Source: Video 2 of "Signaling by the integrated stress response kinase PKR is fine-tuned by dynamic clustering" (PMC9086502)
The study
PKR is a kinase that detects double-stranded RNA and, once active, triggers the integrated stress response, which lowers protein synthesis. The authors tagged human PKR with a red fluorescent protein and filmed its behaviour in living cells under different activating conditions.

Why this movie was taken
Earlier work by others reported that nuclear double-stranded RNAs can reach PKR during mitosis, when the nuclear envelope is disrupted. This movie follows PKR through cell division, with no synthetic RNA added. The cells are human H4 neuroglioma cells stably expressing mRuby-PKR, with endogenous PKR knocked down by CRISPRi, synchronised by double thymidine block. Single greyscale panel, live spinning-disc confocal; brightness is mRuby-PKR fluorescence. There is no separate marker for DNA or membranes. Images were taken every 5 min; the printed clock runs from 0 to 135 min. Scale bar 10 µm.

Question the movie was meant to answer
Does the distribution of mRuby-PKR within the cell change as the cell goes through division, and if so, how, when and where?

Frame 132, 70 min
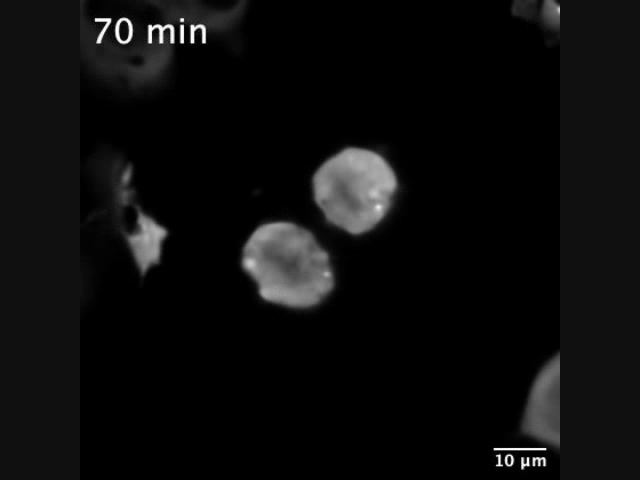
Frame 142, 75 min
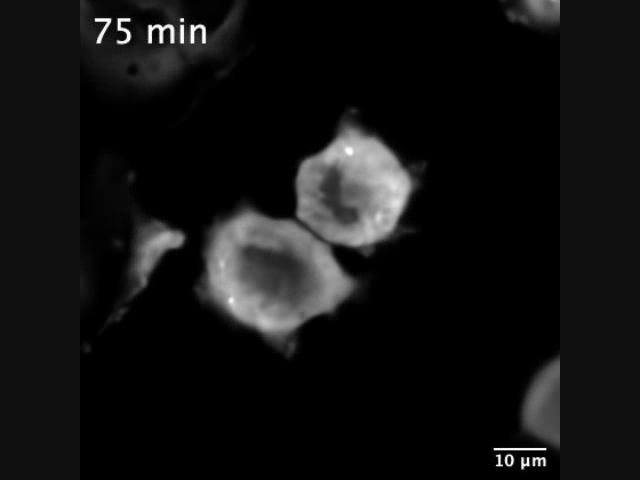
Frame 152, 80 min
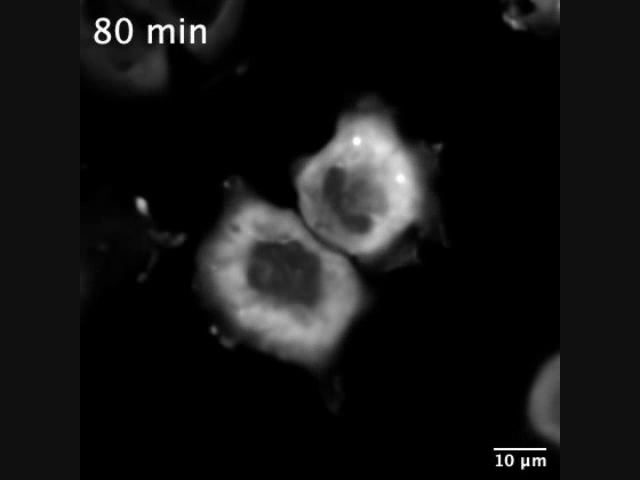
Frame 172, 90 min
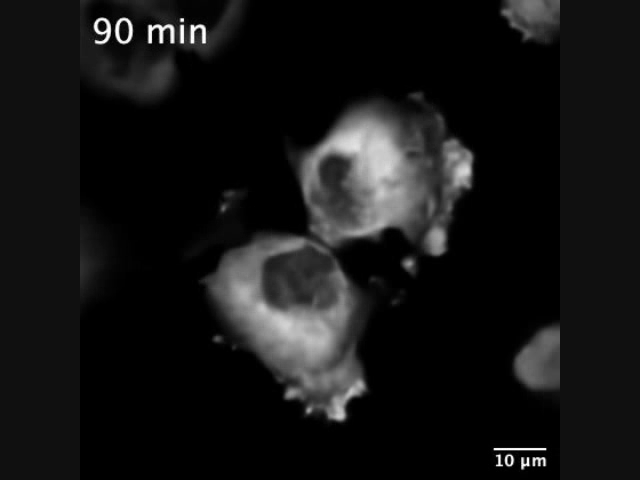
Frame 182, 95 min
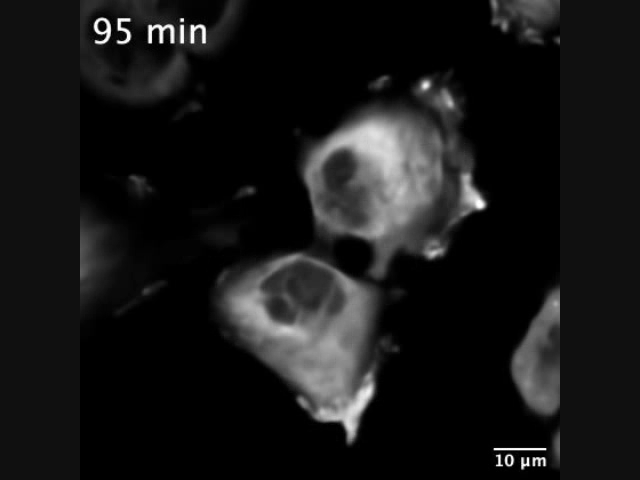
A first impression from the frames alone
Post-mitotic foci match the life history of nuclear-derived bodies left in the cytoplasm. Seen: round cytoplasmic foci about 1 µm across arise around anaphase/telophase, become few while nuclei re-form, and disappear in early interphase. Known: nucleolus-derived foci carrying pre-rRNA and snoRNPs, and mitotic interchromatin granules carrying splicing factors, follow a similar course and empty as nuclear import resumes. PKR can associate with nucleoli and be activated by some snoRNAs. Inference: PKR may be recruited to these existing RNA-rich bodies rather than building clusters on scattered inverted-Alu RNA. That would explain both the late onset and the loss without needing RNA degradation.

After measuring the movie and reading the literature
Spots of PKR appear as cells finish dividing
In one filmed division, a few small spots of the stress sensor PKR appeared as the cell split and mostly faded within about half an hour, as the paper already shows, but nothing in the movies reveals whether they sit on leftovers of the dissolved nucleus.

The tests that this idea needs, markers for nucleolar, speckle or P-body material beside PKR, do not exist in these movies, so its central claim cannot be judged. What can be judged is one division, with two daughters, and part of a neighbour.

The foci are real. The movie contains 28 exposures, each held for about ten frames, so the cited window is five time points. From 50 to 60 min the rounded cell is smooth, with no clear spot at 3 of 3 time points. At 65 min, as the furrow forms, spots appear near the cortex. At 70 and 75 min both daughters hold a few, about 1.3-1.6 times brighter than nearby cytoplasm and 1-2 µm across. The lower daughter has none clear by 80 min, the upper by about 90 min, although the paper still arrows one at 95 min. Meanwhile PKR is excluded from the new nuclei, the ratio falling from about 0.6 at 70 min to 0.2 at 85 min. Decline and nuclear recovery overlap in time; that does not show cause.

Several measurements cut against a nuclear-derived origin. The mother has spots at 20 min with her nucleus intact, and interphase spot counts are no lower than those at mitotic exit. A neighbour has a spot just before it rounds, and after dividing keeps foci for some 20 min. What is distinctive is therefore the gap in metaphase, seen in one cell and one focal plane. The early and later spots need not be the same structures.

Nucleolus-derived foci still match in size, onset and persistence into G1. Interchromatin granules fit worse, since they should already be present when no PKR spots are seen. P-bodies take up PKR after poly I:C, and resting P-bodies cannot be shown free of it because of colour bleed. One dividing cell of a clustering-deficient mutant shows no obvious foci, but its scores overlap with wild type shrunk to that scale, so it decides nothing.

The paper states that PKR clusters form in mitosis and shows this same cell. Reviewers doubted their brightness and the dsRNA explanation; the authors suggested leaked snoRNAs. Only the proposed host body would be new, and it rests on a resemblance in timing. A decisive test is PKR with fibrillarin, SRRM2 and Dcp1a through telophase, in full z-stacks at one-minute intervals.

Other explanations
1. PKR recruited to nucleolus-derived foci (first reader), about 12%. For: they emerge as chromosomes separate, are 0.2-2 µm, contain pre-rRNA and U3/U14 snoRNA, and persist into G1. Against: similar PKR spots with the nucleus intact; the source describes numerous foci, here 1-4 per plane; nothing shows that PKR enters them.
2. Mitotic interchromatin granules, about 5%. For: round cytoplasmic bodies formed after envelope breakdown. Against: no clear PKR foci from 50 to 60 min, when they should exist.
3. P-body related foci, about 13%. For: PKR enters Dcp1a bodies after poly I:C; the sequence interphase spots, metaphase gap, return at exit fits bodies that the paper says dissolve in mitosis. Red at P-bodies was above the surrounding ring even before poly I:C (about 3-fold), but red/green there (about 0.6-0.7, rising to 1.07 at 27 min) cannot separate real PKR from colour bleed. Against: P-bodies look green, not yellow, early on; loss in early G1 is opposite to P-body growth (established knowledge).
4. Cortical folds, blebs, endosomal or Annexin A2 structures, ruffles, focus change, about 20%. For: foci at 65-70 min lie 1.4-2.2 µm from the edge; single plane. Against: at 75-85 min they lie 3-7 µm inside; Annexin A2 bodies arise in prometaphase and are absent at cytokinesis.
The claim that loss needs no RNA degradation is untestable here: exchange, decay, focus change and re-import would look alike.

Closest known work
Nearest: PMC9086502 (opened): same cell, same foci, nuclear-RNA explanation. Left as new: only the proposed host body (nucleolar or speckle remnants), which is untested.
PMC3347620 (opened): nucleolus-derived foci with pre-rRNA from anaphase to G1 in mouse 3T3 cells; PKR is not the subject.
PMC9934293 (opened): mitotic interchromatin granules with SRRM2/PNN; about tau, not PKR.
PMC9388085 (opened): PKR foci containing dsRNA, on exogenous or endogenous dsRNA; no mitosis passage came up.
PMC12852427 (opened): Annexin A2 peripheral mitotic condensates; different timing.
Kim 2014/2018 and Youssef 2015, cited by the source for mitotic PKR activation and snoRNAs, did not come up in searches and were not read.

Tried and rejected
A permissive spot detector returned dozens of edge and texture hits and was discarded; a compactness fit and a local-contrast count replaced it. They disagree on single frames, so contrast was measured at chosen positions, which is not blind. An automatic nuclear ratio was unstable and was replaced by hand-placed windows. V3 red at P-bodies is confounded by colour bleed. The detector finds the bright poly I:C clusters in V1 but also gives hits in early frames, from the overlaid square or other structures, so V1 is not a clean negative control. The V9 mutant test lacks sensitivity.

